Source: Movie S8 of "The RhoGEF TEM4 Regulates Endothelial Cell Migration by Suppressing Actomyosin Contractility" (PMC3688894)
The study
The authors deplete TEM4, an activator of Rho family GTPases, or the GTPase RhoC from human umbilical vein endothelial cells (HUVECs) with lentiviral shRNA, and examine cell migration, the actin cytoskeleton, cell-substrate adhesions and myosin activity.

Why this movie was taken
It is part of a drug test on knockdown cells. HUVECs infected with lentivirus encoding TEM4 shRNA #3 were plated sparsely on gelatin and pretreated for 30 min with 10 µM Y-27632, an inhibitor of Rho-associated kinase (ROCK), an upstream regulator of myosin contractility. Single panel, greyscale transmitted light (the caption says bright field, the methods say 20x phase, on a Nikon Biostation IM); no fluorescent marker is shown. One frame every 5 min for about 3 h (36 frames); no clock is printed. Scale bar 10 µm according to the caption. Companion movies show control cells, TEM4-depleted cells without drug, and control cells with drug.

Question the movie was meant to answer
How do individual TEM4-depleted cells move over time, and how straight are their paths, when ROCK is inhibited?

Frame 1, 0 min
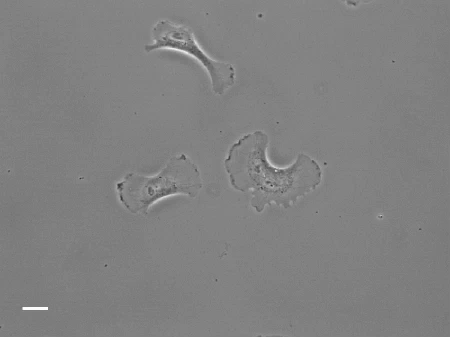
Endothelial cells crawl by coupling Rac-driven actin polymerisation, which pushes out thin lamellae, to adhesions that grip the matrix and to myosin II, which contracts the cell body and pulls in the rear. Rho acting through ROCK raises myosin activity and so helps keep one front dominant over one rear. TEM4, a RhoGEF, is depleted in these HUVECs, and ROCK has been blocked with Y-27632 for 30 minutes. The test is whether reducing contractility changes how far each cell travels and how straight its path is.

Three well-spread cells lie apart on the gelatin, so contact with neighbours is not steering them at this point. None has a clear single front. The upper cell stretches between two opposed lamellae joined by a narrow body; the lower-left cell also spreads at both ends; and the largest is a crescent with two broad lobes and a scalloped margin of small protrusions between them. Phase-dark, irregular rims on the lobes are probably ruffles, suggesting active actin assembly at several edges. The smooth concave sides suggest edges held between adhesions, perhaps by tension that remains despite the drug. One frame cannot show direction, or separate the drug's effect from that of the knockdown.

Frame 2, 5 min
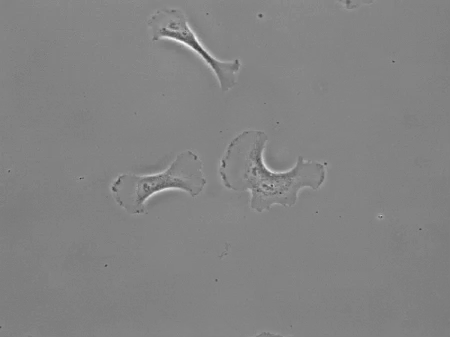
The cells keep pushing out lamellae in competing directions, and only the upper cell is clearly shifting as a whole. Its nucleus and the broad lamella beside it advance together by roughly 4 µm, going by the scale bar, while a pointed corner of that end pulls in. The opposite lamella narrows and the connecting body thins, so that end now looks like a candidate rear, although its outer corner still pushes out slightly.

The lower-left cell extends at both ends and its waist narrows, as expected when two fronts pull on one body. The crescent cell advances both lobes, while the margin between them changes: several small protrusions give way to a broader lobe, with a deep notch beside it where the edge has withdrawn.

Edges can therefore still retract with ROCK inhibited. Residual myosin activity, perhaps through MLCK, or membrane tension combined with adhesion loss could explain this; phase contrast cannot distinguish them. Five minutes is too short to judge path straightness.

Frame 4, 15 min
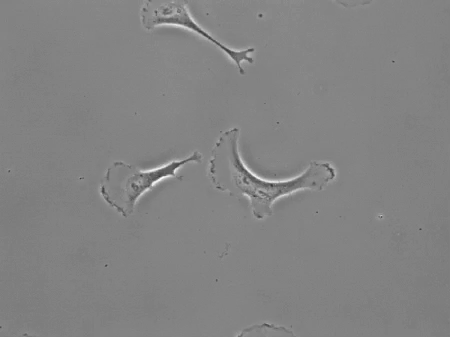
The lower-left cell resolves its two-ended competition. The lamella facing the crescent cell first caves in between pointed corners, then collapses into a narrow tail, while the opposite lamella broadens and advances, with the nucleus following. The tail tip stays nearly where the old margin was, suggesting adhesions there outlast the lamella. Tails that release slowly are known from ROCK inhibition in other cells.

The collapse came as this edge closed on its neighbour, so contact repulsion is possible; however, no contact is resolved, and the crescent's facing lobe kept advancing.

The upper cell's front also advances, drawing its body into a thin strand. Its candidate rear shrinks to a small ruffling knob, then splays into three protrusions farther from the nucleus, so it is not yet a passive rear.

The crescent retracts its concave edge and much of its scalloped margin, leaving three lobes on a narrower body. Left and right lobes pull apart, so it remains without a single front.

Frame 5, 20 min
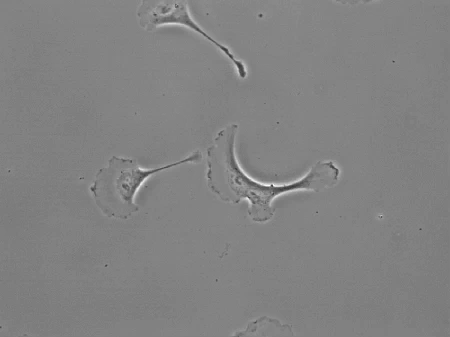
Two cells now have a clear front and rear, but neither rear has let go. The lower-left cell spreads its front lamella into a broad fan and its nucleus follows, while its body empties forward and the tail is drawn into a thread. The flared tip has not moved, so adhesion there still outlasts the pull. With ROCK blocked, traction from the front may be doing much of the work of moving the body.

The upper cell withdraws its three rear protrusions into one dark, thickened club with swellings along the strand, probably collapsed lamella and cytoplasm gathering there. The end as a whole has not shortened toward the nucleus, so this is loss of spreading rather than tail release.

The crescent cell still advances all three lobes, and the arm to the right lobe thins. Its body holds what look like two nuclei, and both shift with the left lobe, which may be gaining dominance. That lobe continues toward the neighbour's tail without recoiling, giving contact repulsion no added support.

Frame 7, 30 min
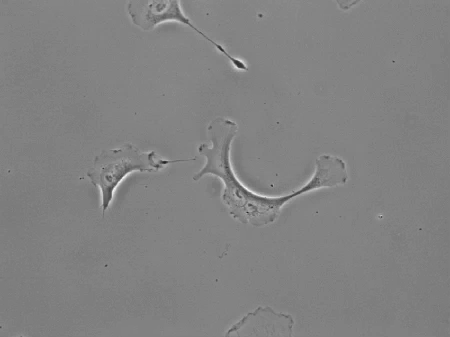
Two of the cells lose the polarity they seemed to be settling into, because established lamellae collapse while new ones form elsewhere. In the lower-left cell, part of the front fan shrinks to a spike, while a ruffling lamella spreads back along the tail. The tail is now a bare thread whose tip has barely moved, so this cell begins to turn without releasing its old rear.

The crescent's left lobe, which I thought was gaining dominance, caves in between points that are probably still anchored by adhesions. Its top keeps spreading, the lower lobe broadens and the right lobe advances. The two nuclei shift toward the lower lobe as the concave edge follows. The collapse reaches the margin beside the neighbour's tail tip, reviving contact repulsion as a possibility, but withdrawal began farther away, so internal competition fits too.

Only the upper cell keeps its direction. Its front and nucleus advance, and the rear club swings into line with the thinning strand, suggesting tension against a rear that still holds.

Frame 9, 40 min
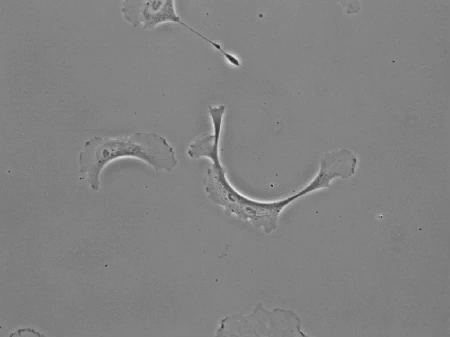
Rears that had been holding now let go, while the fronts keep changing. In the lower-left cell, the tail thread and its anchored tip vanish within five minutes, and the opposite spike shortens and re-spreads. The cell becomes an arch with one broad convex margin, its nucleus shifting toward that side. Its smooth concave edge is probably the new rear, so the cell has turned rather than continued along its earlier path. Adhesion loss and recoil of a stretched tail could achieve this despite ROCK inhibition; residual myosin activity remains possible.

The upper cell's rear club now slides at about the pace of its body, with the strand little changed in length, suggesting its adhesions are slipping.

The crescent's upper lobe collapses to a stalk with a still-advancing tip, while the side knob expands into a lamella and the lower margin spreads. Fronts are still being replaced, not consolidated. The facing lamellae of the two lower cells approach each other, weakening the contact-repulsion explanation.

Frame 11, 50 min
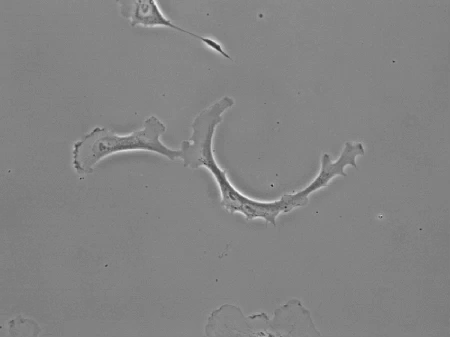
The two lower cells now appear to touch, so neighbours can no longer be ruled out as a steering cue. The lower-left cell's facing lamella reaches almost to the crescent by 45 minutes, then collapses into a forward lobe and a narrow process whose tip meets the crescent's lamella, with possible slight overlap. That could be contact repulsion, but its convex margin was already sagging before contact was visible, and the crescent's touched lamella remains spread. The turn I inferred at 40 minutes was not sustained: this margin caves in while the opposite end spreads and ruffles.

The crescent's side lamella fills in along the stalk, and its tip re-spreads. Its lower margin retracts between points, probably adhesions, while the far lobe narrows yet still extends, so protrusion remains divided.

The upper cell's rear tip keeps sliding, but the club moves faster than the nucleus, shortening the strand and leaving a pointed tail. This suggests recoil or residual contraction against lingering adhesion at the tip.

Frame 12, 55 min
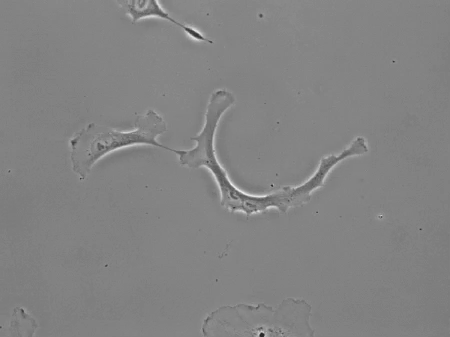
The upper cell's rear has now largely lost its grip. Its tapered tip moves as far as the club and much farther than the nucleus, and the strand shortens sharply. Elastic recoil or ROCK-independent contraction could do this; the adhesion I suggested at the tip can no longer be holding it firmly.

The lower-left cell draws its contact process into a thread whose tip stays at the crescent's margin, while its other lobes spread and its nucleus barely moves. The thread is probably held there by matrix adhesion or a nascent cell-cell junction. The crescent withdraws its edge just above the contact, leaving a spike, yet keeps the touched lamella spread, so repulsion remains uncertain. Its upper tip broadens and ruffles, and its far arm narrows to one blunt tip as a lamella fills out nearer the nuclei.

A fourth cell, entering from below, fills the gap between two lobes to form one broad front, so ROCK inhibition here does not prevent lamellae from consolidating.

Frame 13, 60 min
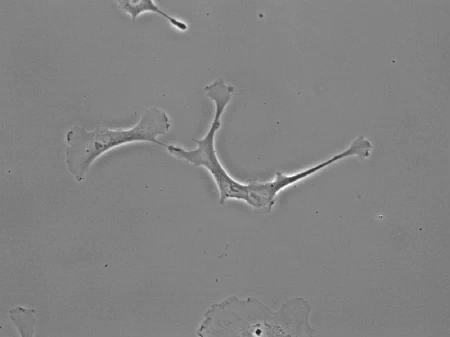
The second nucleus in the crescent now sits in a flat, spread region, and a dark line separates it from the first. The crescent is therefore probably two touching endothelial cells, although a fold in one binucleate cell remains possible. If so, some of the competition I described was two cells pulling apart. The right-hand part loses its lamella beyond the nuclei, leaving a straight, taut arm behind a small splayed tip. The upper arm also thins as its tip fans out and advances.

The contact with the lower-left cell moves toward that cell as its thread shortens, and the crescent's touched lamella is drawn into a narrow process. This favours a cell-cell attachment over matrix anchorage, though the lamella may simply have followed the thread. The lower-left cell still spreads at both ends around a nearly stationary nucleus.

The upper cell absorbs its pointed tail into the club, completing that release. The fourth cell's front splits again at a deepening notch, so its consolidation was brief.

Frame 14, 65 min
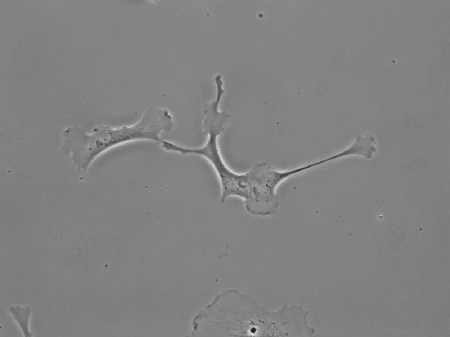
The crescent spreads new lamellae on opposite sides of its right-hand nucleus while its long right arm thins to a strand. Both lamellae start close to the dark line between the nuclei, and the left-hand nuclear region does not spread with them. That fits two touching cells, although one binucleate cell protruding from part of its margin could look the same. The arm's tip still fans out, so this side now has three competing fronts.

On the left-hand side, the upper fan collapses to a narrow process whose tip still inches outward, while paired lamellae open along the shaft behind it. Protrusive activity, probably Rac-driven actin assembly, therefore isn't confined to the tip. Lower contractility may permit such side protrusions, but this movie cannot separate drug from knockdown.

The contact moves farther toward the lower-left cell and the attached process lengthens and thins, favouring cell-cell attachment. The upper cell's rear almost leaves the field in one fast retraction, so ROCK inhibition has not prevented rapid rear release. In the fourth cell, one lobe advances while the other withdraws to spikes.

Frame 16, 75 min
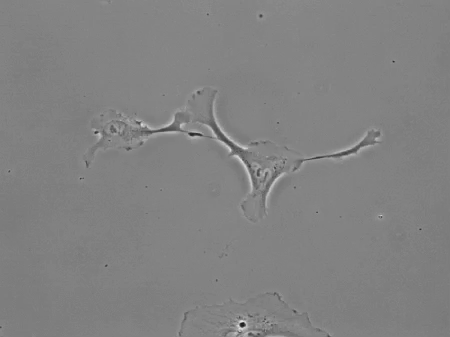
The lower-left endothelial cell and its neighbour stay attached while both rebuild their fronts. The lower-left cell's far lamella shrinks to a narrow tail and its nucleus moves toward the neighbour. Its facing lamella collapses to a strand, while thin lamellae spread around the nucleus. The neighbour's attached process shortens to a dark, swollen end on a thread and the contact shifts back toward that neighbour, reversing the earlier tug. Elastic recoil or residual contraction could do this despite the drug. The neighbour's upper arm turns one side lamella into a broad fan that meets the strand's tip without visible recoil, so contact still isn't simply repulsive.

The paired nuclei now sit side by side in one continuous spread region, and the dark line at 70 minutes is no longer distinct. My two-cell reading is therefore weaker; one binucleate cell is again plausible. This body still has competing fronts: its upper lamella widens, its lower one narrows at the neck, and its long arm's tip loses its fan. The fourth cell fills its notch again, so its split was temporary.

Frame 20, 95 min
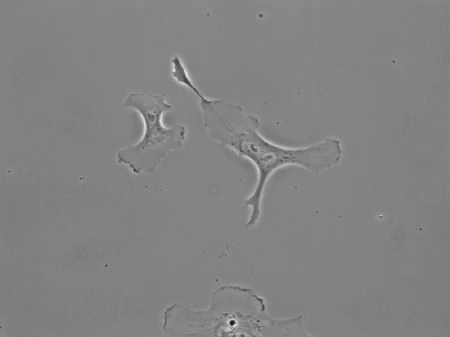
The lower-left endothelial cell breaks from its neighbour and repolarises. Their thread is lost by 80 minutes and a clear gap opens by 85, as its strand shortens to a dark stub. It first spreads toward the former contact and its nucleus moves that way, so detachment isn't followed by immediate repulsion. Its tail releases by 90 minutes, then both flanks cave in, leaving opposed lamellae across its former axis: another turn.

The neighbour replaces arms with lamellae grown from their bases. Its long arm shrinks to a bead on a thread, while a lamella advances along the same path and takes its place, leaving a fine fibre that then disappears. Its upper tip still advances as its fan collapses, and a lamella widens behind it. The lower lobe narrows to a forked process that holds its ground. Both nuclei shift together with no boundary between them, so I now favour one binucleate cell over my 60-minute two-cell reading.

The fourth cell pushes out a new central lobe as its flanks sink. Rapid retraction persists under ROCK inhibition, but stable polarity doesn't emerge.

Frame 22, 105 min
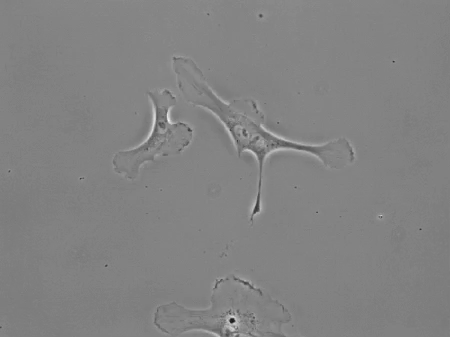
The large binucleate cell again rebuilds a collapsed arm from its base. Its upper arm shrinks to a small dark tip by 100 minutes while a lamella climbs along the shaft; by 105 minutes that lamella has absorbed the shaft and spread to about the old tip's position. Both nuclei shift toward it as the opposite lower process drains to a thread with a dark, nearly stationary tip. That suggests forward traction against a rear that still adheres. The long right arm narrows, yet its terminal fan advances and a smaller lamella ruffles beside the nuclei, so this direction remains contested.

The lower-left cell's new axis fails too: its upper lamella narrows, a lobe grows toward the neighbour with the nucleus following, and the far lamella stretches into an arm. The fourth cell fills one flank beside its central lobe while extending an arm opposite. Smooth concave margins again imply tension between adhesions despite ROCK inhibition, but phase contrast cannot reveal its source.

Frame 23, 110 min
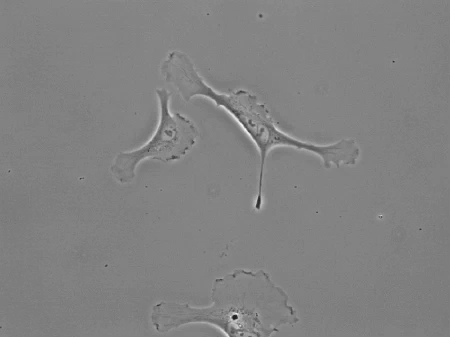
The lower-left endothelial cell gathers its protrusion into one front. Its lobe toward the neighbour widens into a continuous ruffling fan and the nucleus follows, while the upper lamella collapses to a stalk and the far arm narrows. Protrusion between two trailing arms is a more polarised arrangement than it had at 105 minutes, though its earlier fronts didn't last.

The binucleate cell's lower rear now slips: its dark tip rounds up and slides toward the body, so the adhesion I inferred there is giving way, by traction, recoil or residual contraction. Its concave flank straightens as a small spike is absorbed. Both nuclei move toward the side lamella, which broadens along the body, while the rebuilt upper arm thins at its neck, weakening its claim as the front. That arm's lamella nonetheless advances close to the lower-left cell's stalk, so contact could have contributed to the stalk's collapse, but none is resolved.

The fourth cell fills its remaining flank into a broad fan, but keeps its opposing arm.

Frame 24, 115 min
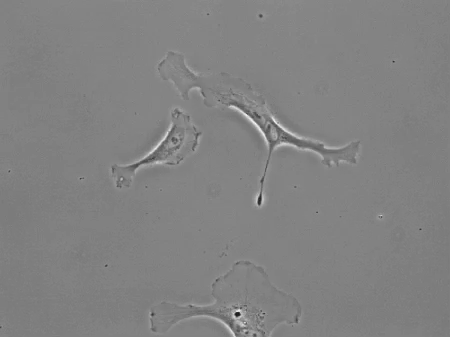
The binucleate endothelial cell refills its upper arm from the base again. Its side lamella shifts away from the nuclei and spreads along the shaft, opening a small lobe on the opposite side, so the neck I took at 110 minutes as weakening the arm's claim is now broad. The clearer nucleus doesn't follow; it moves toward the right arm with the concave flank, although that arm's fan collapses between points. Movement of the nucleus is thus uncoupled here from the strongest protrusion, perhaps through recoil or tension along the body. The lower tail stretches thinner and beads as its tip slips only slightly, so some grip probably remains.

The lower-left cell keeps its front for a second interval. It absorbs the upper stalk, leaving one ruffling front and one drawn-out tail, whose end still holds; its nucleus moves toward the front, but the leading edge advances little. No contact with the neighbour is visible.

The fourth cell pushes its central front ahead while one flank hollows and its opposing arm persists, so polarity can consolidate briefly without becoming exclusive.

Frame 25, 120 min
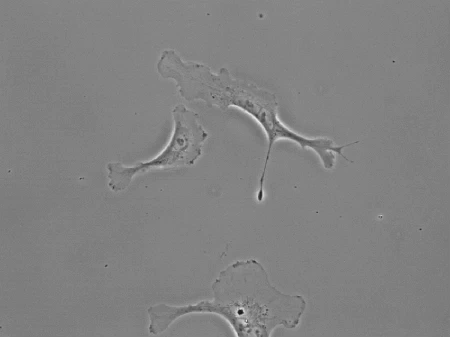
The binucleate cell now recouples its nuclei to its strongest front. Lamella fills the notch along the upper arm and joins base and tip into one broad sheet, and both nuclei move toward it, so the uncoupling at 115 minutes was brief. The competing right arm loses its terminal fan, leaving two thin, forked processes that reach about the old corners; these are probably retraction fibres still held by adhesions, although a side lobe stays spread. The lower tail slides with the body at little-changed length, so its grip is now weak.

The lower-left cell keeps its front for a third interval, and this time the leading edge and nucleus advance together. Its tail end still spreads slightly the opposite way, stretching the cell rather than trailing passively. Its upper corner comes very close to the neighbour's new sheet without clear contact or recoil.

The fourth cell's flank hollows further as its side lobe extends, so its front is dividing again. Without normal ROCK activity, adhesion loss and residual tension may suffice for such turnover.

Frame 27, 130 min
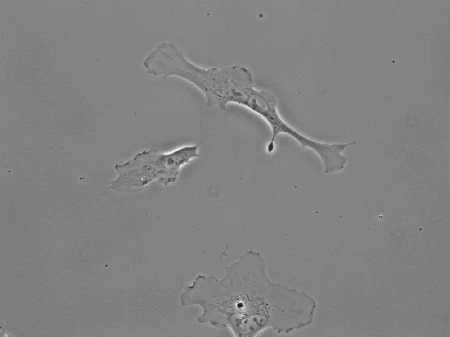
The lower-left endothelial cell reverses its polarity after holding one front for three intervals. By 125 minutes lamellae open along both sides of its tail shaft while the old front still stands, though scalloped and narrower. By 130 minutes that front has collapsed to a thick stub trailing a fine, probably adhesive fibre, and the nucleus has moved toward the former tail. No contact with the neighbour is clear and the new lamellae came first, so internal competition fits better than repulsion.

The binucleate cell's lower tail finally releases: its bead slides toward a nearly stationary body over both steps, suggesting recoil or residual contraction despite ROCK inhibition. Its nuclei follow the advancing upper tip, but the broad sheet narrows behind that tip, a side lamella fans out, and lamella refills the right arm between its forks. A line beside one nucleus keeps the two-cell reading open.

The fourth cell's opposing arm shrinks to a spike, then disappears as a ruffling lamella replaces it from the base, leaving three lobes.

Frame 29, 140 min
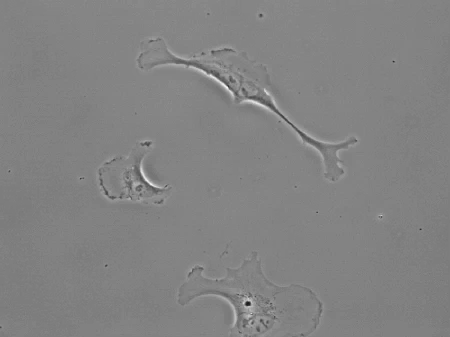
All three cells in view retract one flank while protruding from another. In the lower-left endothelial cell, the reversal continues: by 135 minutes the old front's stub and fibre are gone, replaced by a smooth concave rear between two horns. The nucleus moves away from that rear faster than the ruffling margin opposite advances, suggesting recoil or residual contraction as well as traction. The upper horn lengthens with a ruffling tip, so even this front isn't exclusive.

The binucleate cell absorbs its released tail and spreads a side lamella between its long arms. Its nuclei shift the same way, while the opposite flank withdraws to one point, probably a lingering adhesion. Both arms thin yet their tips still extend outward, so the body moves crosswise while its ends stretch it. A line again separates the nuclei, leaving the two-cell reading unresolved.

The fourth cell's central lobe shrinks to spikes and one flank caves in; its right lobe spreads and the nuclear region shifts toward it. ROCK inhibition still permits rapid repolarisation; whether these new directions last cannot be judged over so short a time.

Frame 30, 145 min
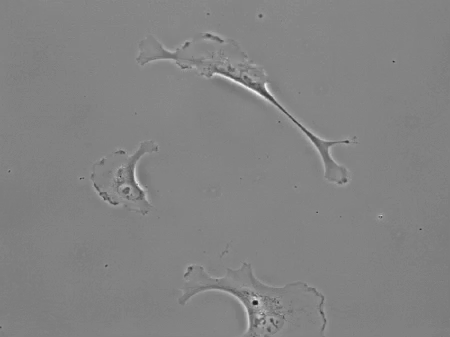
All three endothelial cells carry on in the direction they were taking, each pulling its smooth concave rear in behind a ruffling front. In the binucleate cell, the last point on the withdrawing flank lets go, leaving one smooth edge, and both nuclei shift with it toward the side lamella. That fits the lingering adhesion I suggested there having failed. The lamella also spreads along the upper arm's shaft, ruffling on both sides, while the terminal fan loses its ruffles and narrows: another arm refilled from its base. One fork of the right arm thins, probably to a retraction fibre, as the other spreads.

The lower-left cell draws in its lower horn and becomes a crescent with a broad ruffling margin. Its nucleus again moves farther than that margin, so rear retraction is still contributing, although the upper horn persists.

The fourth cell's concave flank and nucleus move toward its right lobe, while its central spikes shorten and its left arm stays anchored. Fronts can therefore be coherent for minutes without normal ROCK activity.

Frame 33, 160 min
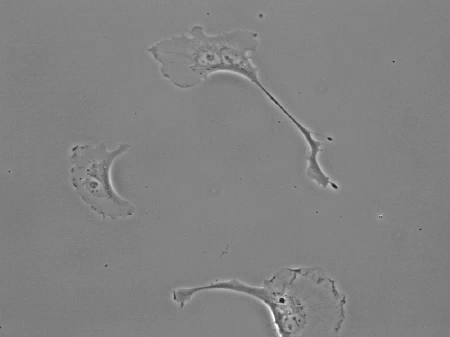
All three endothelial cells broadly hold the directions they had at 145 minutes, so a chosen direction can last a quarter of an hour or more without normal ROCK activity. The lower-left cell has now travelled broadly the same way since its reversal at about 130 minutes. Its margin keeps advancing, but the nucleus and concave rear slow after 155 minutes as a lamella spreads from the lower horn, perhaps a new competitor. The upper horn shortens abruptly at 155 minutes.

The binucleate cell's upper fan collapses within five minutes to a spike, as both nuclei jump toward it and then slow. Lamella advances along the spike and absorbs it, again rebuilding an arm from its base. The right arm still pushes out its lower tip before its fan collapses too, leaving dark-tipped remnants, probably adhesive fibres, as the arm starts to draw in.

The fourth cell loses its central spikes and gathers protrusion into one ruffling fan; nucleus and front advance while the left arm's tip holds, stretching the arm. Front traction may dominate here without normal ROCK activity.

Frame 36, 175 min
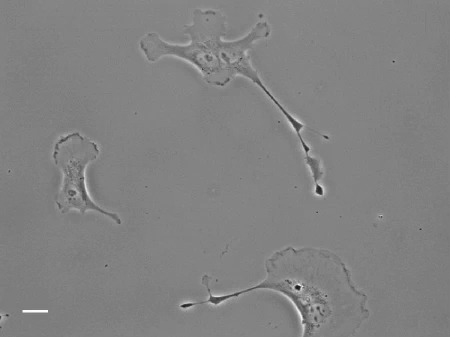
The endothelial cells diverge: the fourth cell keeps one front, the binucleate cell divides its own, and the lower-left cell re-aims its protrusion. The fourth cell's fan spreads into a broad, continuous lamella and its nuclear region follows. By 165 minutes its curved arm straightens and thins, as expected under tension, then its end collapses to a dark bead that barely moves while a small side lamella sprouts. Traction against lingering adhesion fits best.

The binucleate cell's left-hand lamella caves in to an arm by 170 minutes, while its top lobe advances and the upper right corner becomes another arm. A lamella then opens on the formerly smooth rear beside the nuclei, which hardly move. The long tail beads but still holds.

The lower-left cell swings its protrusion through roughly a right angle, but its path has not yet turned. Ruffling concentrates in an upper fan, the old front hollows and the lower lamella thins to a tail. The nucleus nevertheless keeps to the line of the earlier run, covering about 9 µm since 160 minutes, most of it in one step between 165 and 170 minutes as the rear flank pulls in. Rear recoil or residual contraction may be carrying it on while the front reorients. With ROCK inhibited, these cells make directed runs but often change fronts; separating drug from knockdown requires comparison with controls.

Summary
Endothelial cells crawl when actin-driven lamellae pull against adhesions and the rear lets go; Rho–ROCK–myosin contractility normally helps one front dominate. Here TEM4 is depleted and ROCK inhibited. The cells spread and ruffled throughout, but usually at several competing edges, as reported for ROCK-inhibited breast cancer cells (PMC7380942). The upper cell was the exception: it kept one direction, drew out a long tail, released it at 50–65 min and left the field.

The lower-left cell collapsed one end by 15 min, turned around 35–40 min, touched its neighbour at about 50 min, detached by 85 min, held a front at 110–120 min and reversed by 130 min. It then ran on one line to the end, although its ruffling front swung through a right angle after 160 min. The large cell, probably binucleate, repeatedly lost and rebuilt its arms; its nuclei moved one way for about 35 min, returned by about 75 min, then travelled steadily toward the top until about 160 min. The fourth cell turned back at about 95–110 min, ran the other way from about 135 min and settled on one broad front by 150–160 min. Those breast cancer cells lost the ability to retract their tails; here tails did release, through adhesion loss, elastic recoil or residual myosin activity. In HUVECs, MLCK activates myosin mainly at the periphery and ROCK in the interior (PMC11378911), so MLCK is a candidate.

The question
Partly answered. All the cells move, but straightness varies between cells and over time. From nuclear positions at every 5 min, the lower-left cell travelled about 130 µm but ended only about 32 µm from its start (ratio about 0.24). The large cell travelled about 100 µm with about 49 µm net (about 0.5). The upper cell made about 18 µm net in 55 min (about 0.8) before its nucleus reached the edge. The fourth cell, followed by a dark body beside its nucleus, scored about 0.5 from 55 to 175 min, but over 0.9 from 130 min. So directed runs of 30–60 min or more remain possible, joined by turns and reversals. Distances rely on the caption's scale bar, by which the nuclei look small for spread HUVECs, so they may be too low; ratios are unaffected.

The companion movies hold few trackable cells. Without drug, two of three TEM4-depleted cells hardly left their starting places over 150 min. With drug, two control cells also formed several fronts and long tails, with ratios of about 0.8 and 0.4 over 16 frames. These ranges overlap, so the movies suggest but cannot show that ROCK inhibition changed or rescued the knockdown's behaviour.

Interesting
1. The large cell rebuilt collapsed arms from their bases, with lamellae climbing the shafts (75–95, 105, 115–120 and 145–160 min). Old shafts may retain adhesions or signals that favour renewed protrusion. The pattern is clear, the mechanism a guess. Image paxillin and a Rac biosensor together.

2. Nucleus and front sometimes uncoupled. The large cell's clearer nucleus moved away from its strongest protrusion at 115 min. The lower-left nucleus kept to its earlier line at 165–170 min, moving about 7 µm as the rear flank pulled in, while ruffling had shifted to a fan at right angles. Rear recoil or internal tension might carry it. The motion is clear, the force is not. Combine nuclear tracking, traction-force microscopy and laser cutting of tails, with and without blebbistatin.

3. Two nuclei stayed together for three hours, with a line between them visible only at times. Failed cytokinesis could produce a binucleate cell, since Rho signalling supports division, but two adherent cells remain possible. I slightly favour one cell. Stain membrane, VE-cadherin and DNA, and count binucleate cells in controls.

